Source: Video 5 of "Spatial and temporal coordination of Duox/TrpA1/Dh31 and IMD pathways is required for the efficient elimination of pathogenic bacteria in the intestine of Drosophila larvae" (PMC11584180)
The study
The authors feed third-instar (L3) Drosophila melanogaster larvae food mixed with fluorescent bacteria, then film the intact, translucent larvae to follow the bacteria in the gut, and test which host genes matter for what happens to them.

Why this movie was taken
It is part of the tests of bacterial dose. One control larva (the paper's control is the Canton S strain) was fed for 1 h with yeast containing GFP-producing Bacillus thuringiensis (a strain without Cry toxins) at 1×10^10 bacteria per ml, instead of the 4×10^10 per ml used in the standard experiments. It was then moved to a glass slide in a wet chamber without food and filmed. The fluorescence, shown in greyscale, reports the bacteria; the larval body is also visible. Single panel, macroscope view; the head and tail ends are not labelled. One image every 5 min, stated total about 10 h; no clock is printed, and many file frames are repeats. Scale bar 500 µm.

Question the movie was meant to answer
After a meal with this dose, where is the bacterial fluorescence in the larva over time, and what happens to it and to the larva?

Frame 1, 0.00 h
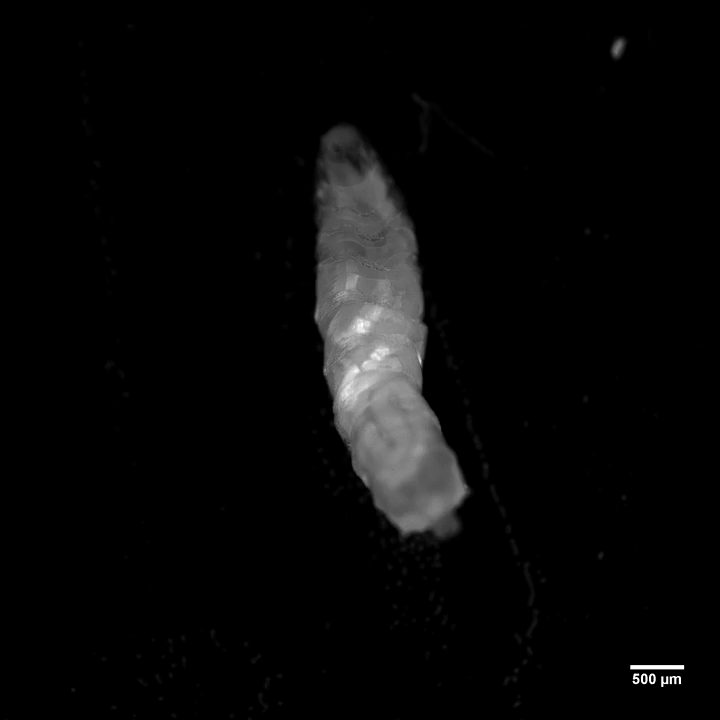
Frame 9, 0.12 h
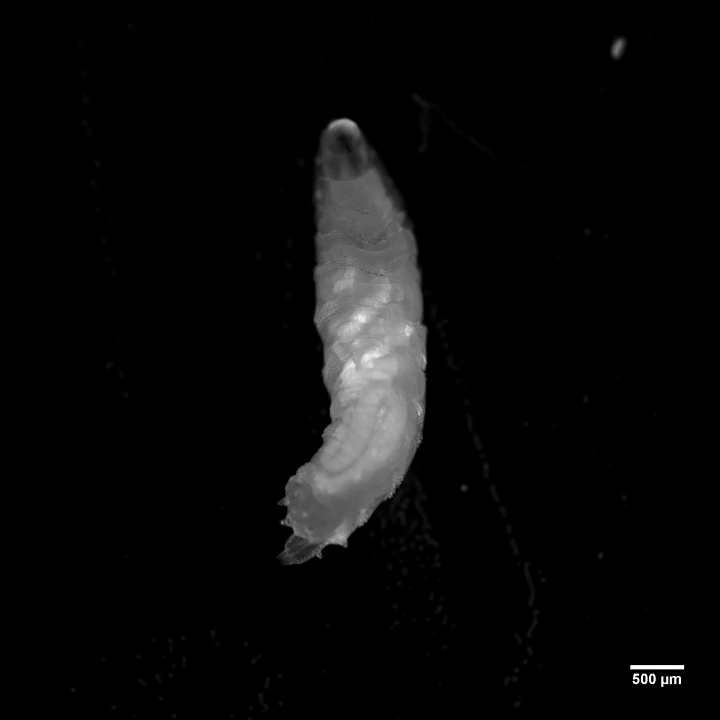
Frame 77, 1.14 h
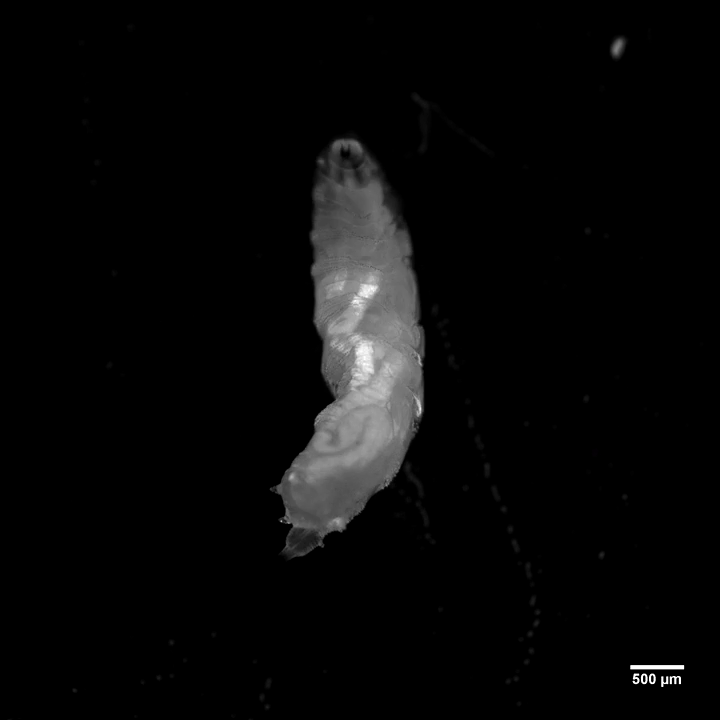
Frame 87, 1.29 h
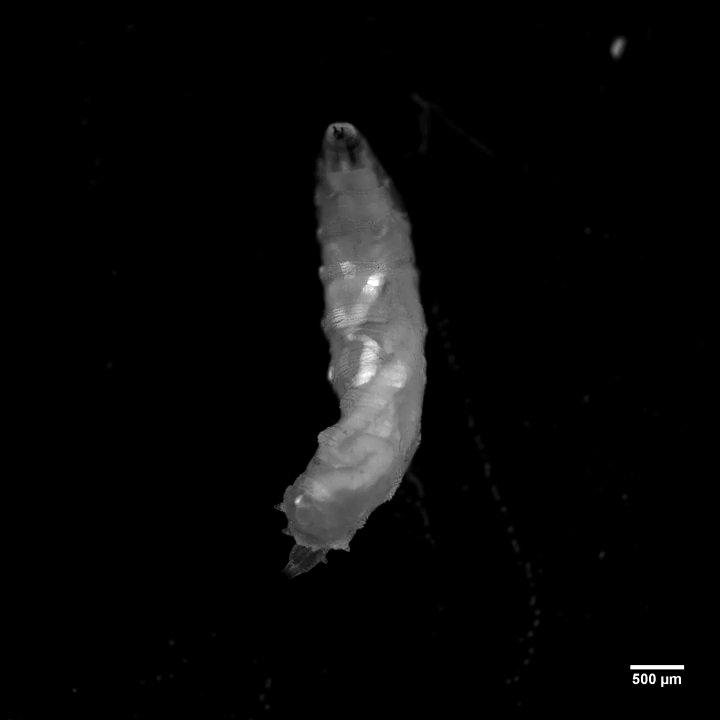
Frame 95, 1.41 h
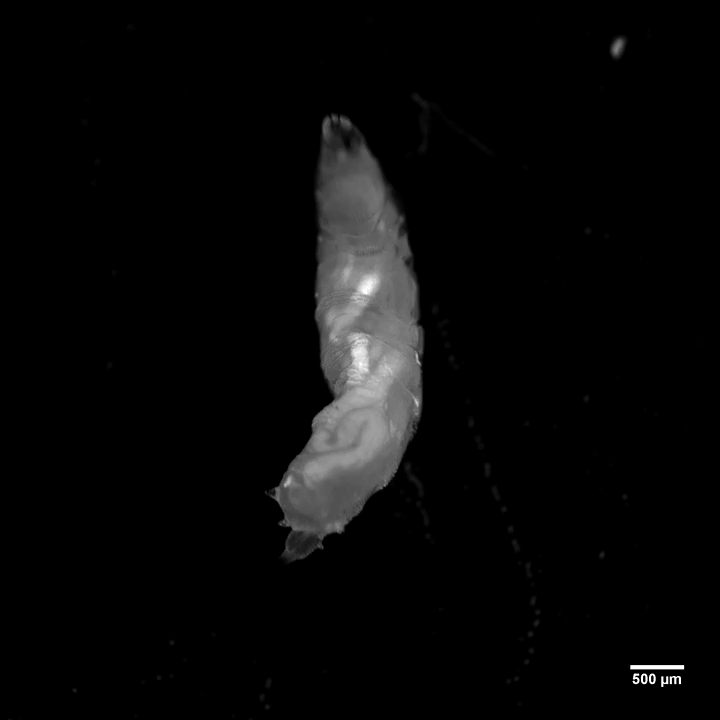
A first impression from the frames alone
Two-speed transit: bacterial GFP collects at the anus for about two hours while most of the load stays in the middle trunk and the coil between stays pale. Seen: a faint spot beside a tail papilla at about 0.24 h brightens through posture changes, saturates by about 1.8 h and becomes the expelled drop. Over the same period both trunk loops stay bright, and no bright front crosses the posterior coil. A single plug moving as one body would not do this. Inference: a small fraction slips past a partly closed holding point. Alternatively, the material was already in the hindgut when filming began and was concentrated there by rectal water recovery. A third option is that dim bacteria crossing the coil regained brightness near the anus through a change of pH, oxygen (GFP maturation needs it) or depth. Each would change how 'retention' at this dose is read.

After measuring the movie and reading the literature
Glow builds at larva's anus before being expelled
In the only fly larva filmed after a lower dose of glowing bacteria, a fixed bright spot grew beside the presumed anus and left as a drop after about two hours, while the brightest gut loops stayed mid-body until about then and no bright mass was seen crossing the gut coil between them; whether the early spot was bacteria was not tested.

The sighting is real in the one larva filmed at this dose; its cause cannot be told from the movie. The tests that would decide it, an inert tracer, hindgut dissection, and larvae fed non-fluorescent bacteria, are missing.

A small spot lies at a fixed place beside a tail papilla, consistent with the anus, and is visible from about 0.24-0.4 h. Its integrated brightness about doubles, noisily, to 1.14 h, rises another three to four fold by 1.74 h, holds, and appears outside the body as a drop at 2.37 h. The drop grows until about 3.4 h. A fixed debris speck brightens only slightly, so gain does not explain this. The clock may run about 20% short.

The trunk loops stay bright until about 2.0 h, then lose about three quarters of their bright excess by 2.63 h, as the drop appears and grows. The coil shows no bright front, whereas the same kymograph shows one for Lp in Video 4.

I first took the coil's pale glow as dilute bacteria in ordinary transit. A control went against that. Coil brightness relative to the anterior body is about 1.6 here and 1.5-2.1 in two larvae whose bacteria were blocked, Videos 2 and 3, though 0.9-1.4 in Video 1. The glow may be the gut's own. Larvae with unblocked Bt in Figure 4A have a bright coil, which this larva lacks in the first two hours. Both facts give some support to the first reader's idea of partial holding, and I raised it to about 22%.

Ordinary passage still leads at about 45%. The larva fed for an hour before filming. The paper reports posterior arrival and excretion in this very movie and little blockage at low Bt doses. The larval hindgut and anus can contract every 38 s, so many deliveries fall between images. But the long wait before expulsion and the late steep rise are not explained by that.

Autofluorescent excreta entering below the coil is equally open, at about 22%. Video 3 has a tail spot that is green and red together in six of seven frames measured, before the dextran front arrives; the seventh frame disagrees. Video 2's tail brightens diffusely during blockage; Video 1's does not. None of five other movies shows a drop.

Excretion is in the paper. The build-up, its timing and the coincident trunk fading are not in the text and figures I read, and rest on one larva.

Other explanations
1. Autofluorescent excreta, e.g. tubule products joining below the coil (about 22%). FOR: needs no passage through the coil; high body background (about 85 of 255); Video 3's tail spot is green and red together before the dextran front, excess G/R 0.76-0.96 in 6 of 7 frames against body 0.50-0.81. AGAINST: the seventh frame gives 2.65; the drop is brighter than the GFP loops; Video 1 has no tail spot; the Video 3 spot may be another structure.
2. First reader's reading: a small fraction slips past a partly closed holding point (about 22%). FOR: trunk loops stay bright to 2.0 h with a coil no brighter than in blocked larvae, unlike unblocked Bt in Figure 4A; the trunk fades as the drop grows. AGAINST: no holding point seen; two loops, not one bolus; spot material is not traced to them; the paper calls this larva unblocked.
3. A compact bolus crossed between 5-min images, or too deep to see (about 8%). FOR: trunk loss and drop growth coincide. AGAINST: no image of it; it does not explain the early spot.
4. GFP regains brightness near the anus by pH or oxygen (about 3%). Untestable here.
A focus, posture or gain artefact for the whole rise is rejected: the spot ends as a physical drop.

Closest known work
Nearest opened: PMC11584180 (source; passages and figures). Same movie; reports posterior arrival and excretion. Left as new: a timed build-up at the anus before expulsion, and the trunk loops fading as the drop grows, in one larva.
PMC4244571 (opened, passages): larval hindgut and anal sphincter expel dyed faeces every 38 s; same event in yeast-fed larvae, no such bacterial build-up in the passages read.
PMC2933646 (opened, passages): Dh31 cells and a narrow valve-like bend between anterior and acidic midgut; a possible holding point, nothing on the anus.
PMC4699737, PMC6138423 (abstracts only): TrpA1-dependent defecation of pathogens; Dh31 contractions that help eliminate bacteria.

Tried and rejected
My own first argument, that a coil brighter than the anterior body shows dilute bacteria in it, is withdrawn: blocked larvae give similar ratios. Tail-maximum and plain top-hat tracking locked on papillae or window edges early and were not used for the early spot. Axial kymographs mix loops lying side by side and exclude a bright front, not dim flow. Video 3 ratios are compressed 8-bit values with possible dextran bleed-through. An exact trunk/drop balance was not tried because the drop is saturated. A folder (other14) not opened by me was not used. Searches for tubule autofluorescence and Bt passage gave nothing closer.

